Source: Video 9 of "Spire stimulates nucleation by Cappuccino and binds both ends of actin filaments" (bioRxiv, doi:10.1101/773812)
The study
The authors attach the N-terminal half of Spire (SpirNT) to beads, add the C-terminal half of Capu (CapuCT), and watch purified actin assemble by TIRF microscopy, to learn how the two proteins work together. No cells are filmed.

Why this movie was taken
To follow individual filaments around beads carrying both proteins. Streptavidin beads 100 nm across carry SpirNT-biotin, were incubated with GFP-CapuCT (green), and sit on a coverslip. In solution are 600 nM actin, 20% Oregon Green-labelled (magenta), 2.4 µM S. pombe profilin and 600 pM mouse capping protein. Low actin and profilin limit spontaneous nucleation and pointed-end growth; capping protein blocks growth at barbed ends not bound by CapuCT. A title card listing conditions comes first, then a single two-colour panel. Coloured triangles, if present, are the authors' marks. The printed clock appears to be min:s and reads 06:30 in the last frame; frame interval not stated. Scale bar 10 µm.

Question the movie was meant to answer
How do individual actin filaments and their ends behave over time in relation to the beads?

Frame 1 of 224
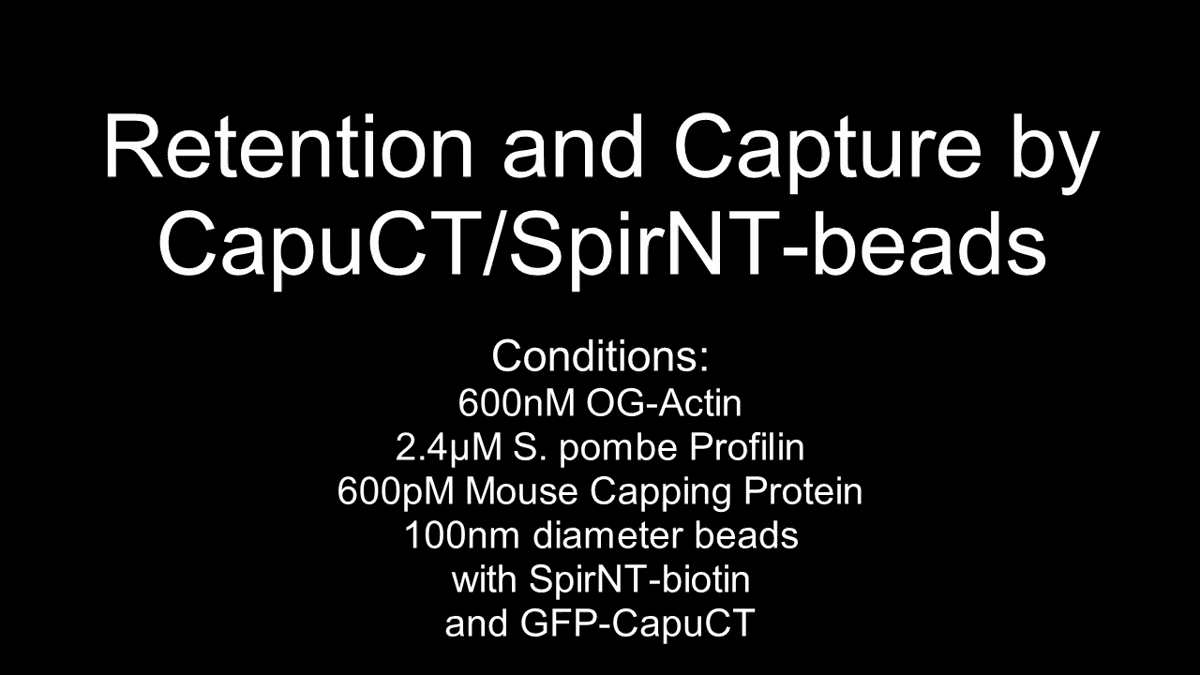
This is a reconstituted actin-nucleating system, stripped to a few purified proteins. SpirNT carries WH2 domains that bind actin monomers and a KIND domain that, in other work, binds the C-terminal tail of Capu. SpirNT is tethered to each bead, so it should recruit GFP-CapuCT there. CapuCT's FH2 dimer can nucleate a filament and stay on its barbed end as subunits add, while its FH1 region feeds in profilin-actin. Profilin suppresses spontaneous nucleation and pointed-end growth, and capping protein stops unprotected barbed ends, so sustained elongation should point to a barbed end protected by CapuCT.

The experiment asks where filaments start and where their barbed ends go. If a bead holds a growing barbed end, new subunits enter at the bead and push older filament outward, perhaps buckling it. If the barbed end leaves, it should grow away from the bead, with or without CapuCT. A filament formed in solution might also land on a bead by its end or its side, so attachment alone will not prove nucleation there.

Only the title card is shown so far, so the state of assembly is unknown. Its words "retention and capture" are the authors' conclusion, still to be tested against the filaments.

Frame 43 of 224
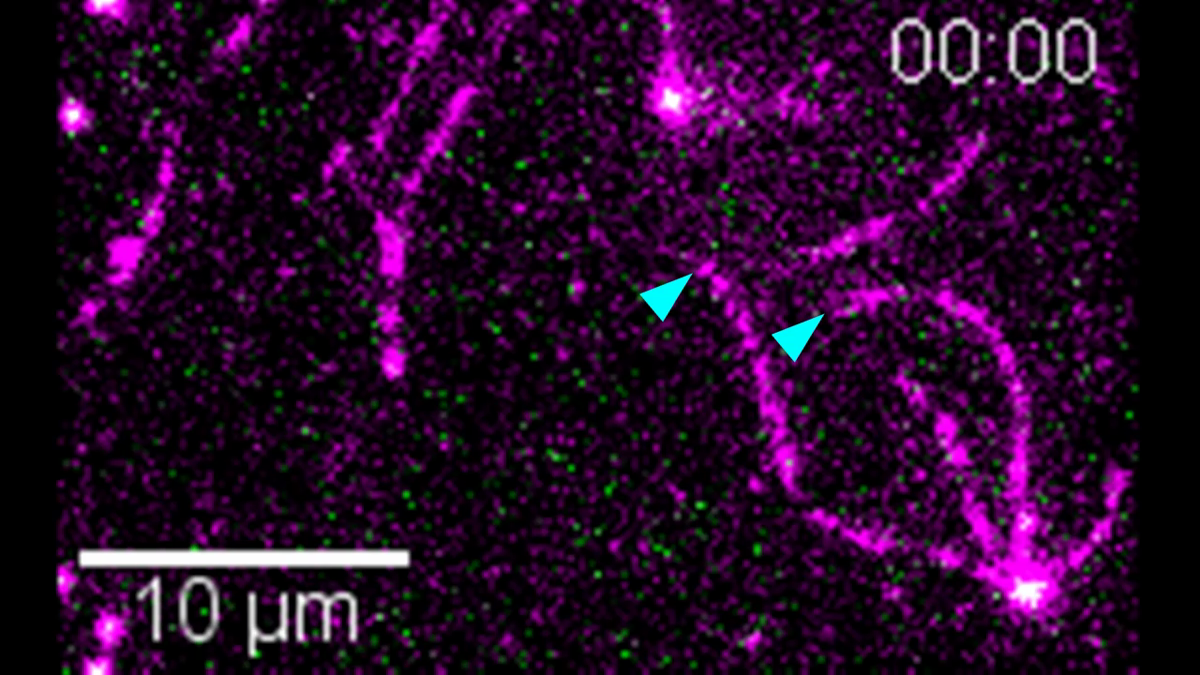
Actin assembly is already well under way at clock zero, so these filaments formed before the recording and their origin was not seen. At least four filaments converge on one bead, or a small cluster of beads too close to resolve, where GFP-CapuCT and actin signals overlap. Some of that overlap may be Oregon Green bleed-through from dense actin. The two filaments with marked far ends run roughly 13–15 µm, thousands of subunits each, although a faint gap at a bend leaves open whether one of them is continuous.

Neither marked end carries GFP clearly above the background specks, but a single CapuCT dimer could be too dim to detect, so this does not say which end is out. If CapuCT stays on the bead, the barbed ends are there and the far ends are pointed. If CapuCT leaves with the barbed end, SpirNT would be holding the pointed end and the far end should grow. Other filaments lie away from any obvious bead, so solution-formed filaments could be available for capture. Polarity awaits growth: insertion at the bead should push filament outward or buckle it, while a free barbed end should lengthen at its tip.

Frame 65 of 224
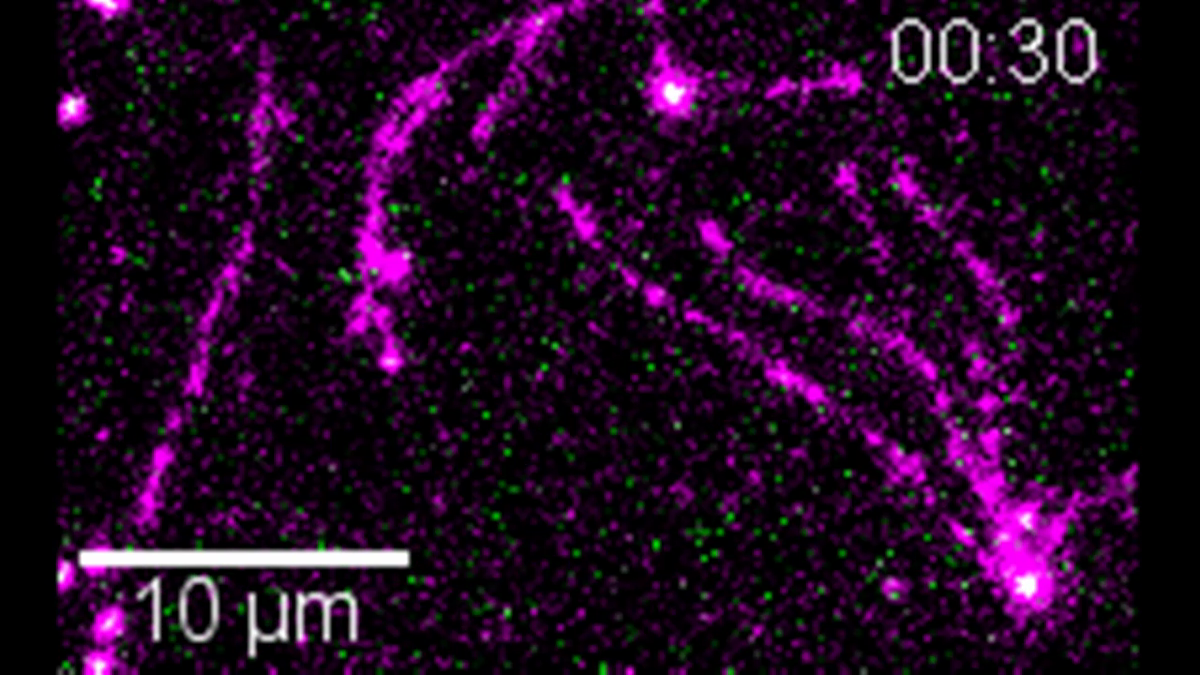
The bead's filaments are elongating while the bead holds them by one end. Over 30 s the two marked filaments grow from about 12.6 to 15.3 µm and from about 15.1 to 18.7 µm, close to 0.09 µm, or some 30 subunits, per second. In other work a free barbed end adds roughly 10 subunits per second per µM actin, only about 6 here, and an FH2 from Capu's mammalian orthologue raised growth from about 9 to 54 subunits per second in 1 µM profilin-actin (PMC3934834). The speed therefore points to a barbed end carried by CapuCT.

The growing end appears to be the far one. Brighter and dimmer patches along the shafts keep their distance from the bead as the filaments lengthen, whereas insertion at the bead would have pushed them outward by almost 3 µm. CapuCT has thus probably left with the barbed end, and SpirNT may be what holds the pointed end. The far ends show no persistent GFP, probably because one dimer is too dim. The free lengths meanwhile swing and straighten thermally.

A second bright spot about 2 µm from the bead stays put, so the filaments may be shared between two anchors. An apparently unattached filament nearby now lies closer to them, but no capture is clear.

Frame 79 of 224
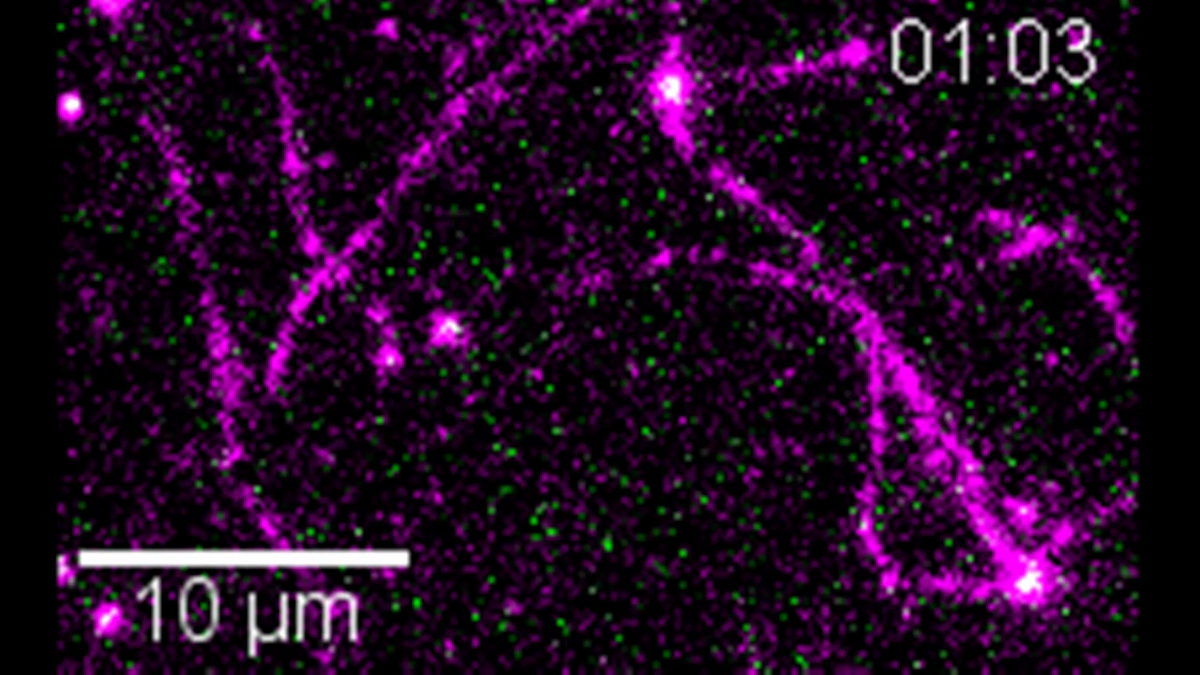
A filament held at one end by the original bead has grown long enough to bridge to a second bead. At 00:30 it was about 15 µm, too short for the gap of nearly 19 µm. It keeps lengthening at about 0.09 µm per second while it swings, its tip approaches the second bead by 01:00, and its outline joins that bead's actin and GFP signal at 01:03. Because the far end is the growing, presumably barbed and CapuCT-bearing one, the second bead's SpirNT may be meeting a barbed end it can bind. Side-binding or chance overlap would look the same, and one frame cannot show retention.

Other contacts do not last. The neighbouring filament, now more than 20 µm long, touches a mobile GFP- and actin-bearing spot with its tip at 00:48 and 00:54, then separates by 01:00. The unattached filament that neared the original bead drifts off, so it was not stably captured.

One shaft now bends sharply beside the original bead. Its patches have stayed a fixed distance from the bead, so slack from thermal motion explains the bend better than subunit insertion there.

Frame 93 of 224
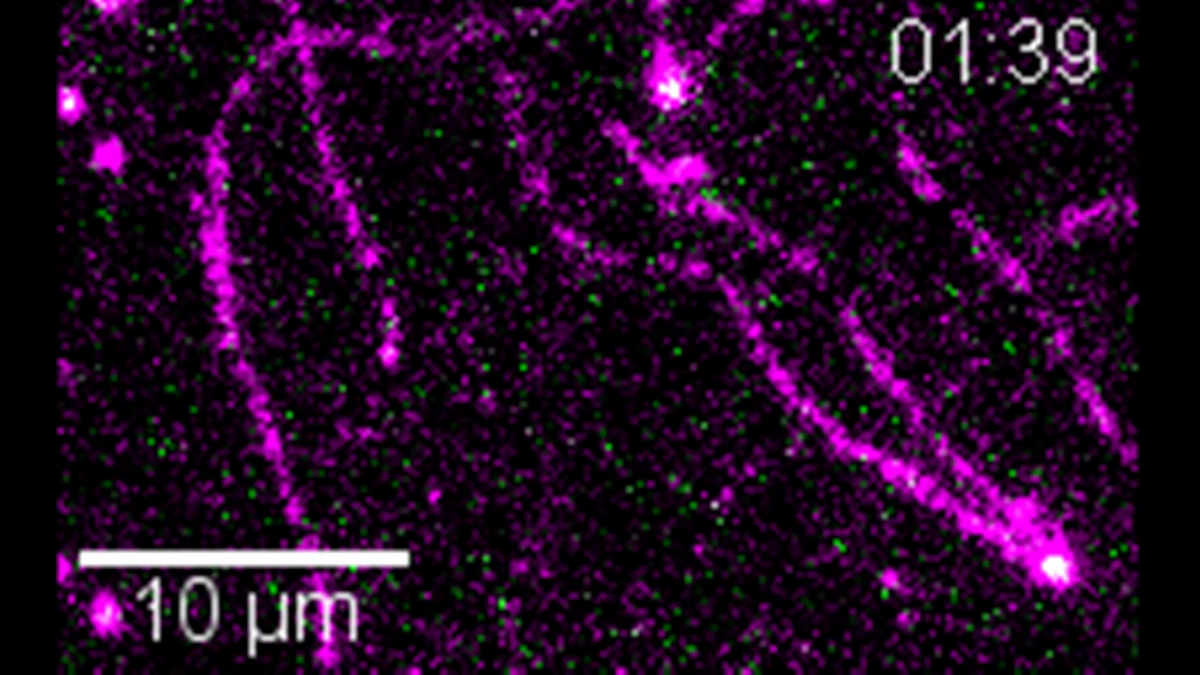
The bridge between the two beads was temporary, and the filament that made it has stopped growing. It stays connected to the second bead until about 01:18, pulls slightly away by 01:24 and is clearly separate by 01:33, so this contact lasted roughly 15–20 s. Its length then stays near 19 µm through 01:39, while its neighbour on the same original bead goes on growing, from about 21 to 24 µm. The arrest therefore belongs to one end. Probably the encounter removed CapuCT from the barbed end, which SpirNT or capping protein then blocked; in other work Spire's N-terminal half displaces a Fmn2-type formin from barbed ends and caps them (PMC3934834). Loss of CapuCT by chance is also possible.

The original bead meanwhile keeps its filaments. The sharp bend beside it straightens by 01:39 as the filament gains length at its far end. From about 01:24 the bead itself shifts about 1 µm outward while its neighbouring spot stays put; its hold on the glass is probably loose, and loss of the bridge may have freed it.

Elsewhere, a filament end stays fixed at one small spot while its shaft swings. That spot shows no clear GFP, so nonspecific sticking is as plausible as a dim CapuCT attachment.

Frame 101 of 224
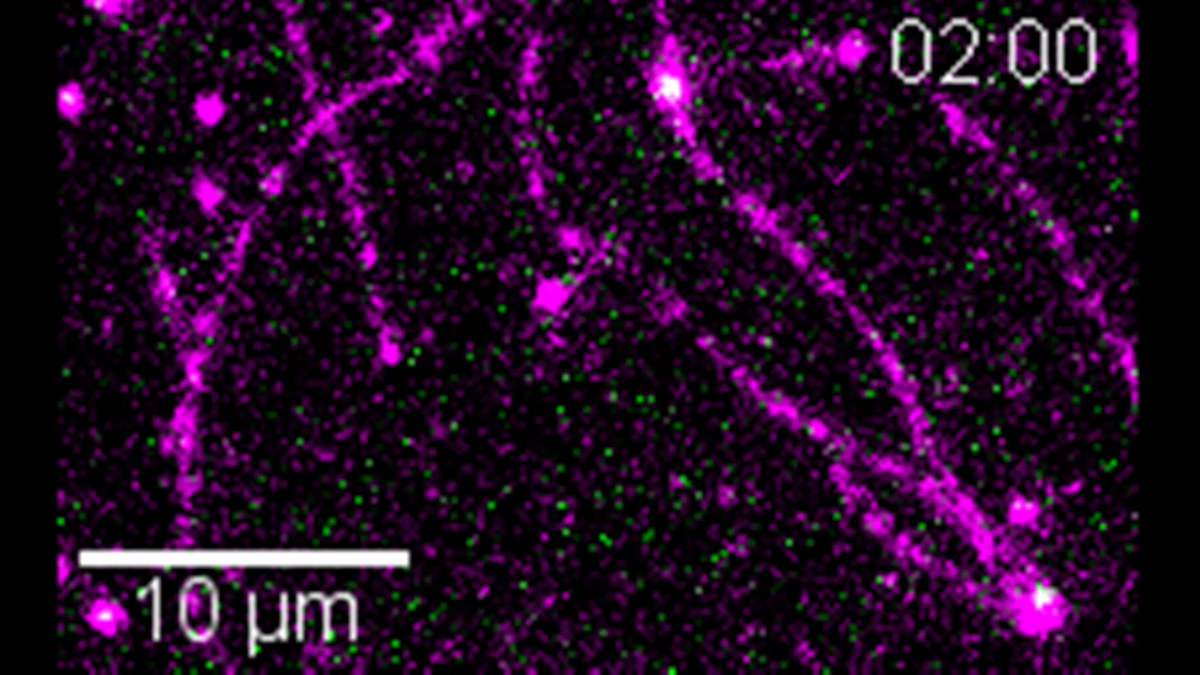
The filament held by the original bead has reached the second bead again. Its free tip hovers beside that bead from about 01:45 to 01:54, and by 02:00 the shaft runs into it, spanning about 19–20 µm. Thermal swinging of a long tethered filament probably brings the same end back repeatedly. It has not grown detectably since 01:03, so this is a presumably barbed end that has lost CapuCT or been capped. The neighbouring filament keeps lengthening, to about 26 µm by 01:48. One frame cannot distinguish capture from another passing contact.

The original bead jumps a further 1 µm or so between 01:54 and 02:00, and its filaments stay attached and still converge on it. The neighbouring spot stays behind with no filament clearly joined to it, so the earlier idea of two shared anchors now looks unlikely. The bead's grip on its filaments outlasts its grip on the glass, as expected if SpirNT firmly holds their near, pointed ends. Because the jump slightly widens the gap between the beads, the bridge did not pull it.

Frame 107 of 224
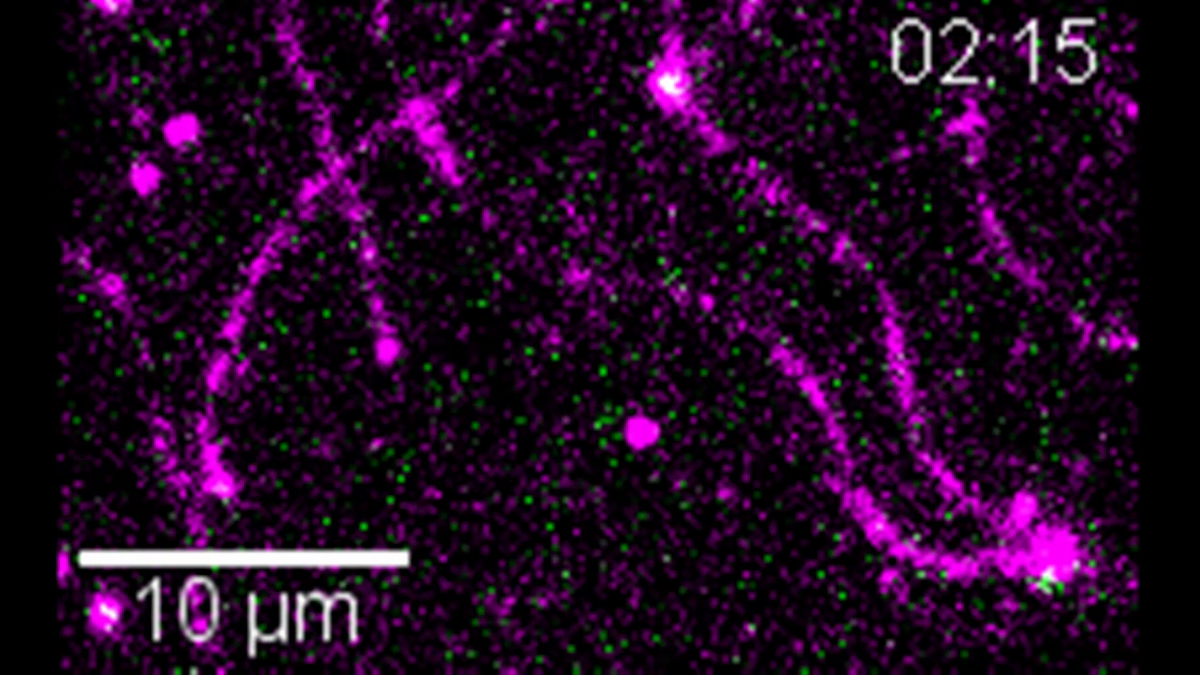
The second bead's contact with the visiting filament proves temporary again, while the original bead keeps hold of its filaments. The tip is close to the second bead at 02:03, swings about 2 µm aside by 02:09, and lines up with that bead again at 02:15. Repeated encounters by a tethered end, probably thermal, explain this better than stable capture. The filament's contour stays near 19 µm, so its growth remains arrested even when its tip is free of the bead. Something other than the second bead, perhaps capping protein, is probably keeping that end from elongating.

The original bead drifts back about 1.5 µm toward its fixed neighbouring spot, and the lower shaft curves more sharply beside it. That slack probably comes from the bead's return and thermal bending, not from insertion. The GFP-CapuCT signal shifts around the bead, probably because a loose bead wobbles between exposures, not because CapuCT leaves.

I should correct my last note: the bridging filament now passes through or over the neighbouring spot, so a second anchor there is possible after all.

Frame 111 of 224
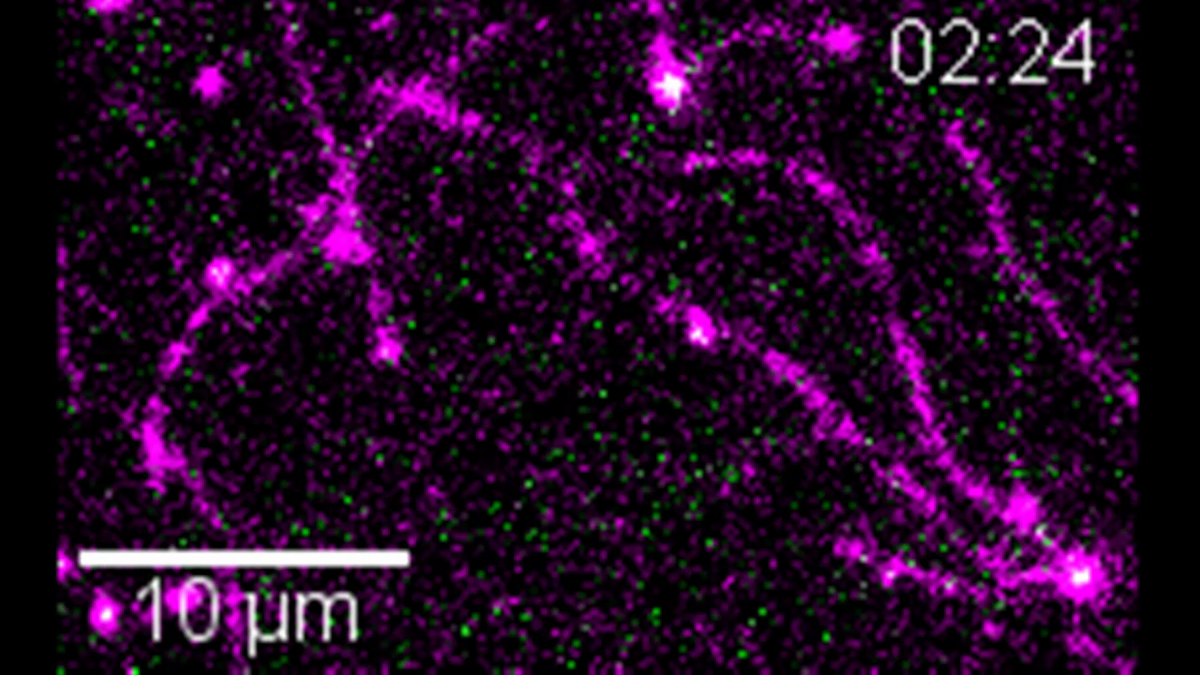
The second bead again fails to keep the visiting filament. The shaft runs nearly straight into it at 02:18, but by 02:24 the tip lies about 2.5 µm away, with contour length still near 19 µm, so growth there is still arrested. The original bead shifts another 1 µm or so without losing its filaments, so its strong hold still contrasts with these passing contacts.

The lower shaft close to the bead is probably two filaments running side by side, because by 02:24 two separate shafts fan out from the original bead. One is short, under 10 µm. The other is the long filament that has been growing since clock zero; it can be followed for 25 µm or more and its far part now crosses filaments on the opposite side.

A mobile spot with GFP and actin signal moves roughly 3 µm by 02:18, then only about 1 µm more by 02:24, ending on this long filament. The shaft continues well beyond the spot, so the spot touches its side; it has not caught an end. Binding or chance overlap would look alike, so persistence is the test.

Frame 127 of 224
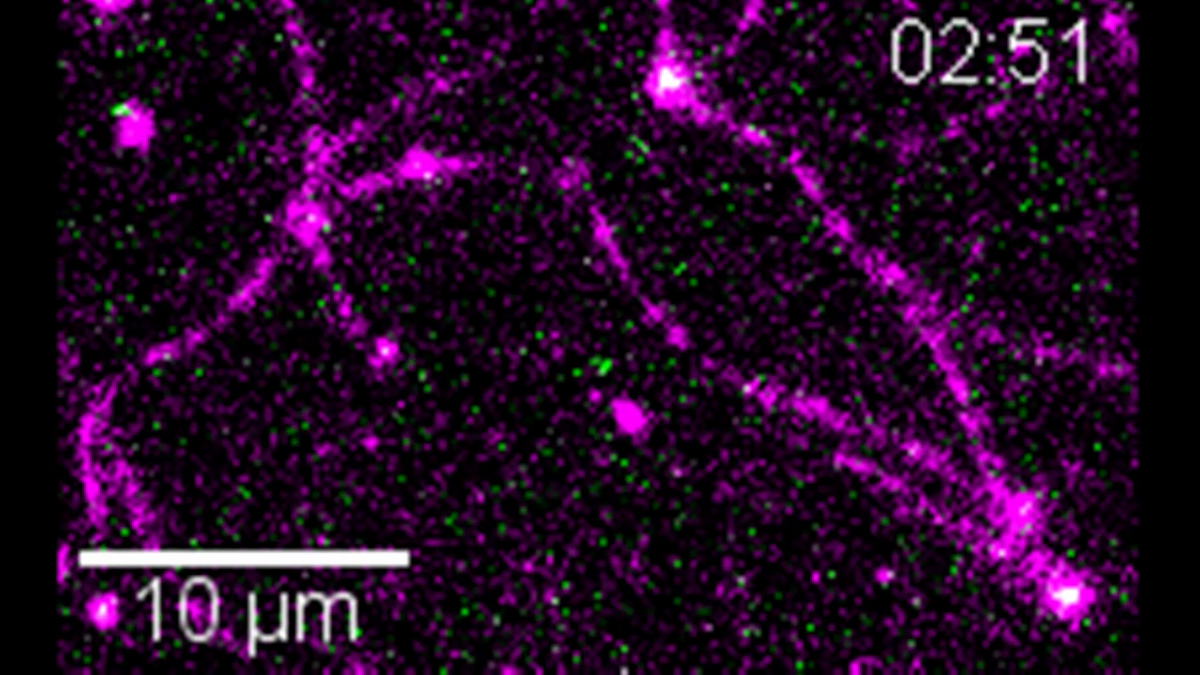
The second bead has joined the filament from the original bead again, in a contact that may be a real capture. The tip region swings past at 02:30 and 02:33, still 2–3 µm away. By 02:39 the shaft reaches the bead, at 02:42 it meets it where the authors' marker points, and at 02:51 it is still joined and nearly straight. About 12 s of contact is shorter than the earlier bridge that failed, so retention still has to be tested. The length stays near 20 µm, and the straightening probably reflects lost slack or bending in depth, with no sign of pulling.

The end in contact is the far one that grew until about 01:03, so SpirNT on the second bead is probably binding a barbed end while the original bead holds the pointed end. At 02:33 the shaft seemed to extend slightly past the level of the bead, which keeps side-binding open. The neighbouring filament is still longer, about 27 µm by 02:30, and its tip is moving among filaments on the far side of the field.

The mobile spot stays on that long filament until 02:39, then lies several µm away by 02:42, so its contact with the shaft was not stable.

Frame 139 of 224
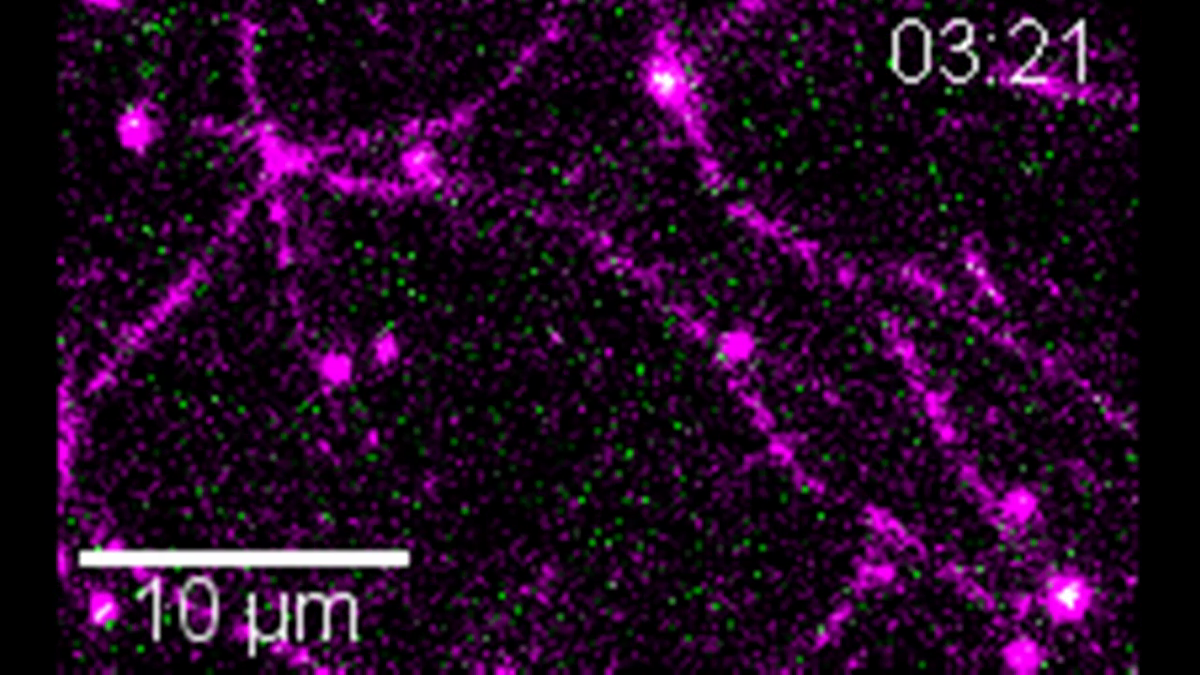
The second bead now holds its filament in a way that looks like real capture. From 02:39 to 03:21 a shaft stays joined to this GFP-CapuCT-bearing bead, about 42 s and more than twice the earlier failed contact, while its free part swings and bends sharply. Thermal swinging pivots the filament about the bead without freeing it, as expected if SpirNT holds the barbed end, though side-binding is not excluded. The bridge stays near 20 µm, so it is not growing while held at both ends.

By 03:15–03:21 the lower part of this bridge runs into or over the spot beside the original bead, so that spot could share in anchoring it. The shafts cross another filament and show gaps, and continuity is not certain throughout.

The other long filament on the original bead has grown to about 33 µm by 03:21, more than twice its length at clock zero, and its tip now lies near a third bead that settled on the glass at about 02:51. A mobile spot, perhaps another bead, joins this filament by 02:57 and remains on it to 03:21 as it shifts. That suggests side-binding; its GFP is only intermittent.

